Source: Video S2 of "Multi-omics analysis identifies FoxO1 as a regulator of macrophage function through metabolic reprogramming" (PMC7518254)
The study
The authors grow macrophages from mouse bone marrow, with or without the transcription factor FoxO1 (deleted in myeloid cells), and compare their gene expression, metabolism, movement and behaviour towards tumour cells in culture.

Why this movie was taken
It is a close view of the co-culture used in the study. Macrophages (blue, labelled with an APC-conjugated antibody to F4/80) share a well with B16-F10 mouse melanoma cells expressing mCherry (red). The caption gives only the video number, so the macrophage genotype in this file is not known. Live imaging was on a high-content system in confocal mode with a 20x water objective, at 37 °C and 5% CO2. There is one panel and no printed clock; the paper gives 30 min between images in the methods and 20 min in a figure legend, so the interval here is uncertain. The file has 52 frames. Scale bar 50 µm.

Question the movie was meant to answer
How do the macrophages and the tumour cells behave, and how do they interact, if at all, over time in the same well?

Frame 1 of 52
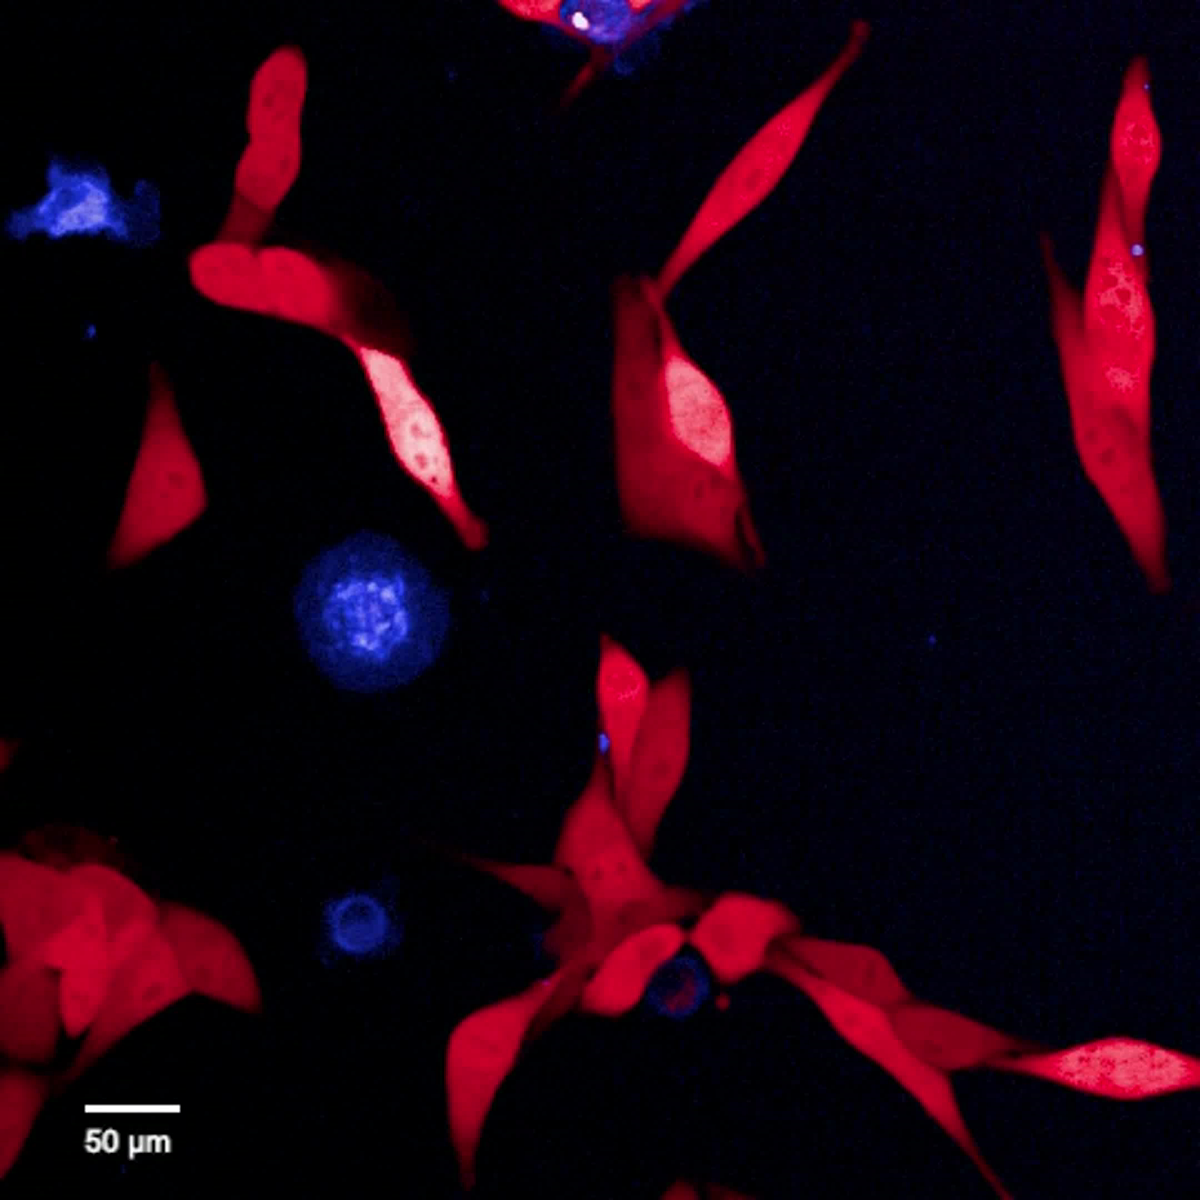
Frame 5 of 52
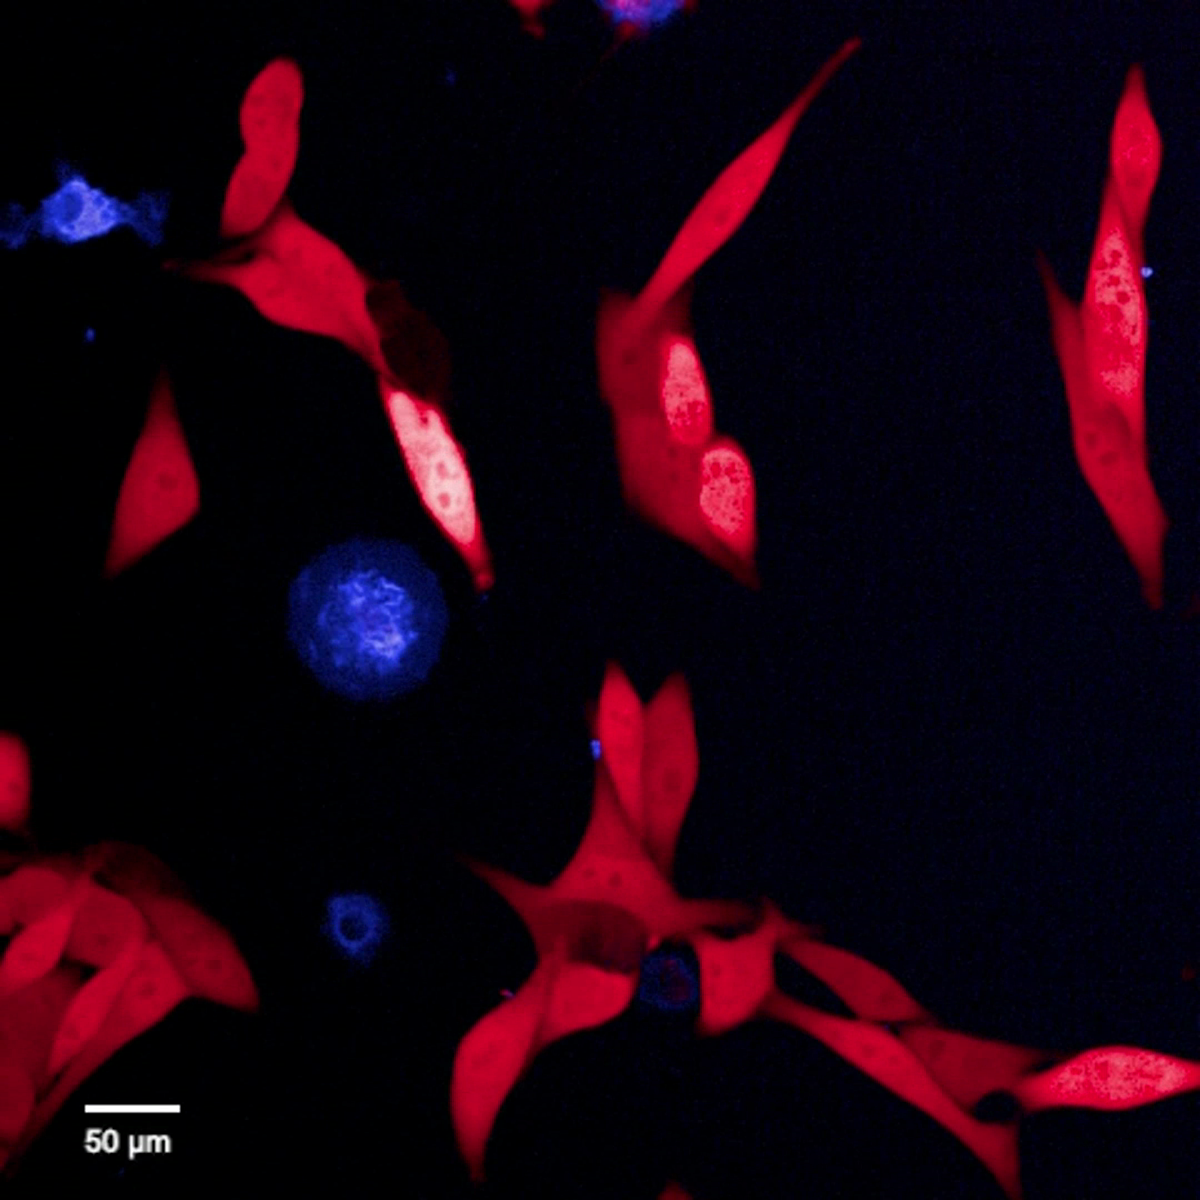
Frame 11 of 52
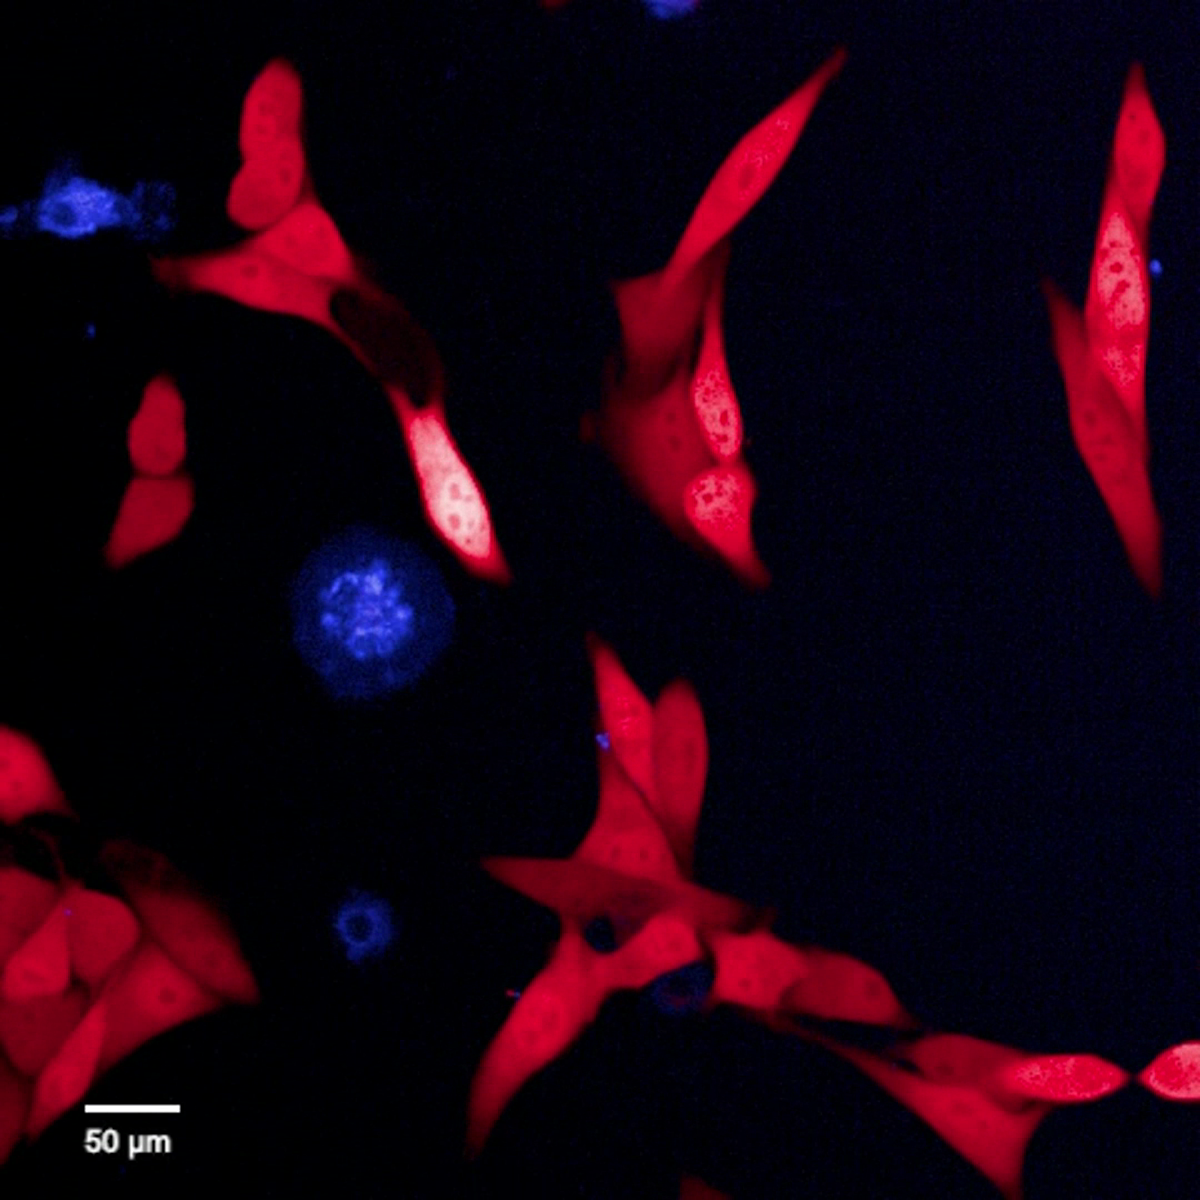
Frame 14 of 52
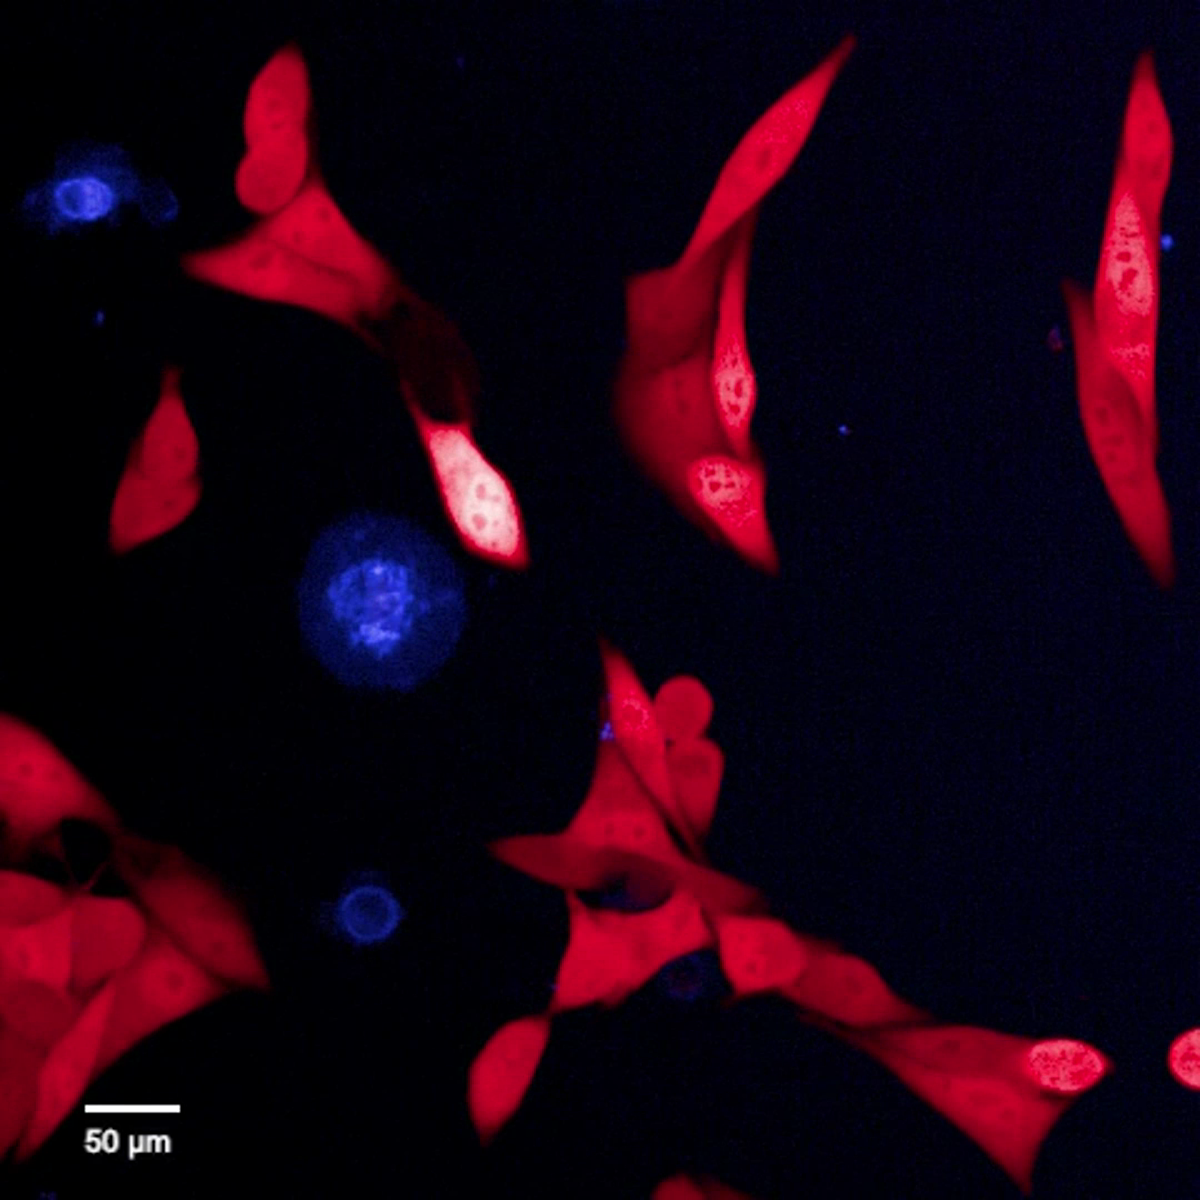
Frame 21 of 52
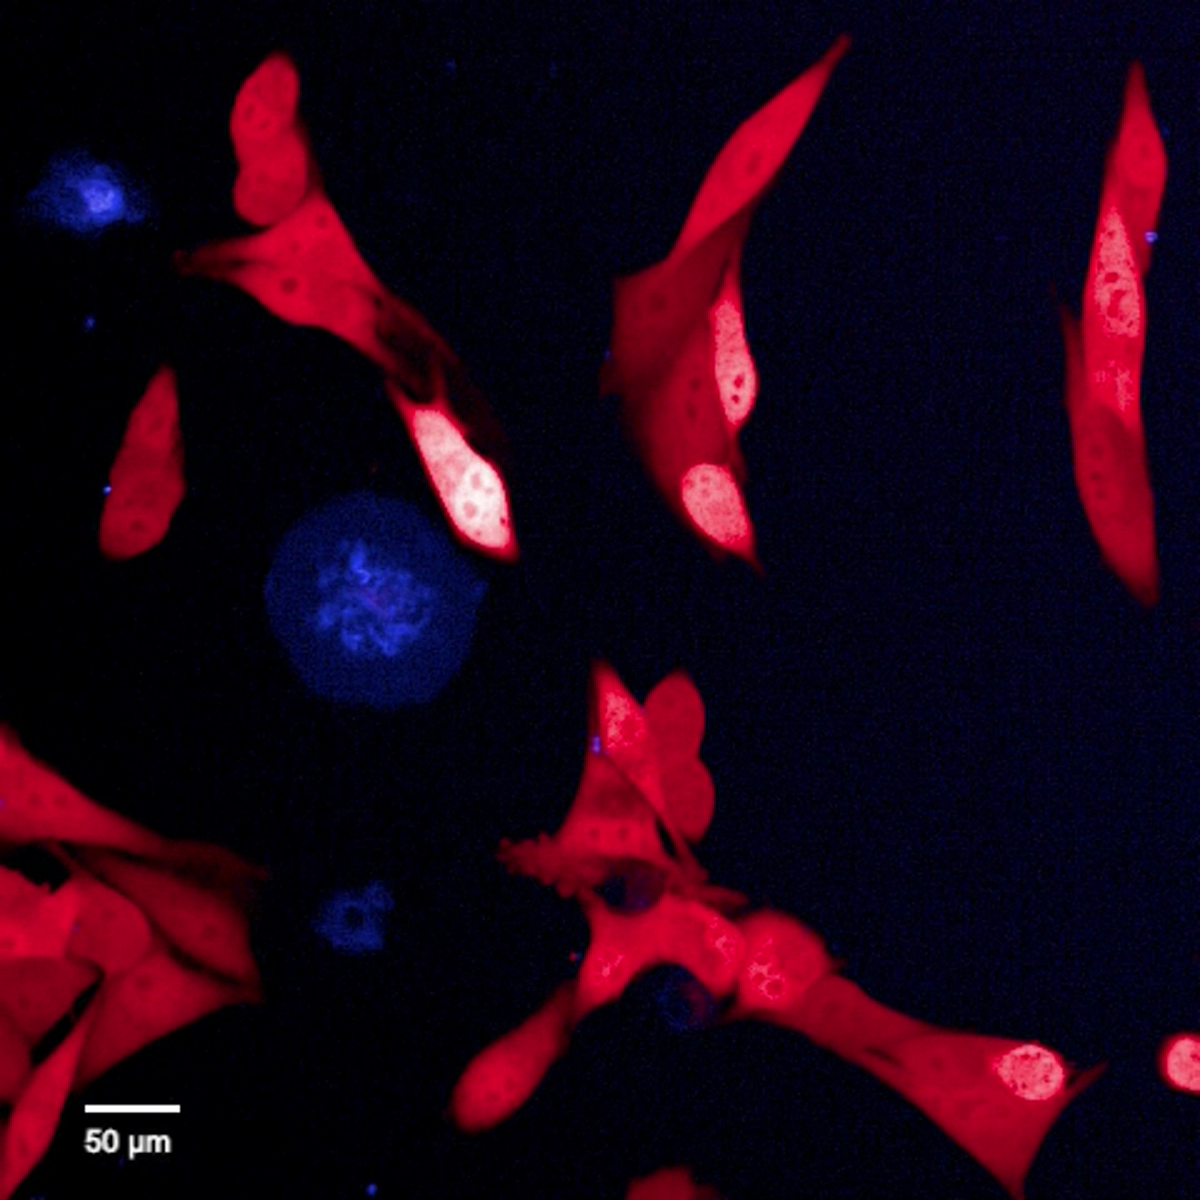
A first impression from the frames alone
The melanoma lineages that start with the most mCherry nearly all die, while many dim neighbours survive. Seen: four lineages are clearly the brightest at the start, before any shrinkage could concentrate their mCherry. The brightest cell empties at frames 33-34. Both daughters of the upper central division bleb (frames 39-41 and 44-47). One lower-chain daughter is compact by frame 27 and its sister is a ghost at frame 44. The middle cell of the rightmost chain empties near frame 51. Dim cells touching several of them are still spread at frame 52, including the upper-left pair, the large upper central cell and the lower cell of the rightmost chain. Inference: expression level or illumination of the fluorophore may predict death better than macrophage contact, because mCherry-sensitised phototoxicity, expression burden or a linked cell state would all select bright cells. Caveats: there are only four lineages, and some dim cells also die, including the earliest clear death (frames 21-25). If this holds, mCherry loss in co-culture is a biased measure of killing.

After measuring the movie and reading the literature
Brightest tumour cells die in one field only
In this one field all four tumour-cell lineages with the most red fluorescent protein die while 11 of the 21 other scored cells survive, but in two companion movies none of the 15 bright cells that could be followed to the same frame died, so brightness is not shown to predict death in general.

The first reader noticed that the melanoma lineages with the most mCherry nearly all die, and suggested that the reporter, or light falling on it, may do part of the killing. What would settle this, tumour-only movies at several light doses, is not available, and the one outside test I could make came out against it.

In this field the observation holds. The four named lineages have the four highest frame-1 values of the scored cells, although the fourth is a near tie. All four collapse, bleb or become ghosts, whereas 11 of the other 21 scored cells survive. Dead cells started brighter (AUC 0.75, p=0.04). The link survives shuffling of fates within touching groups (p=0.03) and four of five recodings of doubtful cells. It weakens without the four lineages (AUC 0.65, p=0.28), a test with little power, and among the dead alone brighter cells do not clearly die sooner.

There are reasons for caution. Fourteen of 25 cells die, so four deaths in four would come by chance 8% of the time. The idea came from the same cells that test it. Two of the four lineages were about to divide, which changes brightness. A dim cell dies first, and in the right chain the less bright top cell is lost before the middle one. Many cells whiten only as they condense.

The companion movies do not repeat it. In S1B nine of nine bright seeds are present at frame 52, and the brightest is spread at frame 145. In S1A six of ten were followed alive, one only to frame 40; the other four are unresolved. One S1B cell looks compact at 84. These movies have a wider field, an uncalibrated display and no dim comparison group, so they refute a strong general rule but not a weak or dose-dependent one.

The paper images at full excitation power, but its tumour-only wells grow best, to about 360%, which argues against strong light damage there. Macrophage distance explains fate no better. The brightest cell's remnant enters the disc macrophage after condensing; Fig. S3C shows this as phagocytosis. The paper does not relate brightness to death. mCherry toxicity is known in neurons.

I therefore keep a narrow claim: 4 of 4 bright lineages died in one field, with no repeat in two movies. Chance is the likeliest explanation (about 45%), and the cause is untested.

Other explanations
1. mCherry-sensitised phototoxicity, 15%. For: 100% excitation power, 200 ms, up to 96 time points; in-field link. Against: no death by frame 52 among 14 S1 bright cells followed that far; tumour-only counts rise to about 360% at 48 h and white-bright cells are still visible there at 28 h (Fig. 6). S2 may have had another light dose.
2. Expression burden or a linked state (recent division, ploidy), 20%. For: two of the four lineages divided shortly before; mCherry lowers neuron viability elsewhere. Against: S1 bright cells persist and at least one divides.
3. Early condensation or rounding makes doomed cells bright, 15% as main cause. For: later in the movie cells brighten as they condense (top right cell 217 to 415 between frames 32 and 39). Against: all four were spread or dividing at frame 1.
4. Macrophages choosing bright cells, 5%. For: the brightest cell's remnant enters the disc macrophage. Against: the other three are about 160-280 µm from the nearest labelled macrophage.
5. Saturation or drift: rejected as cause; few saturated pixels and median red 157-161 throughout.

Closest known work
Nearest opened: PMC9278655, red fluorescent proteins in neurons, where mCherry is less well tolerated than Crimson. Same: reporter toxicity. Differs: compares proteins in neurons, not brightness of single tumour cells.
PMC7709005 (opened): photosensitiser proteins kill HeLa cells under strong light. Differs: proteins made for killing, tens to hundreds of J/cm2.
PMC7518254 (source, opened): same movie, shown as phagocytosis; no brightness analysis.
PMC11567556 and PMC10620154: abstracts only, general phototoxicity.
Left as new: only the link between starting mCherry and death within one B16/macrophage field. No such paper was found in six searches.

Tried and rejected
Brightness against death time among the dead: no clear link. Macrophage distance: no link. Bleaching or drift: median red flat. Count of bright objects in S1 as survival: ambiguous, since round new cells dim as they spread. Automatic tracking in S1 merges and loses cells, so the losses were checked by eye where possible; both S1B losses proved tracker failures. My first draft called the in-field link absent; the sensitivity test showed that was too strong, and I changed it.

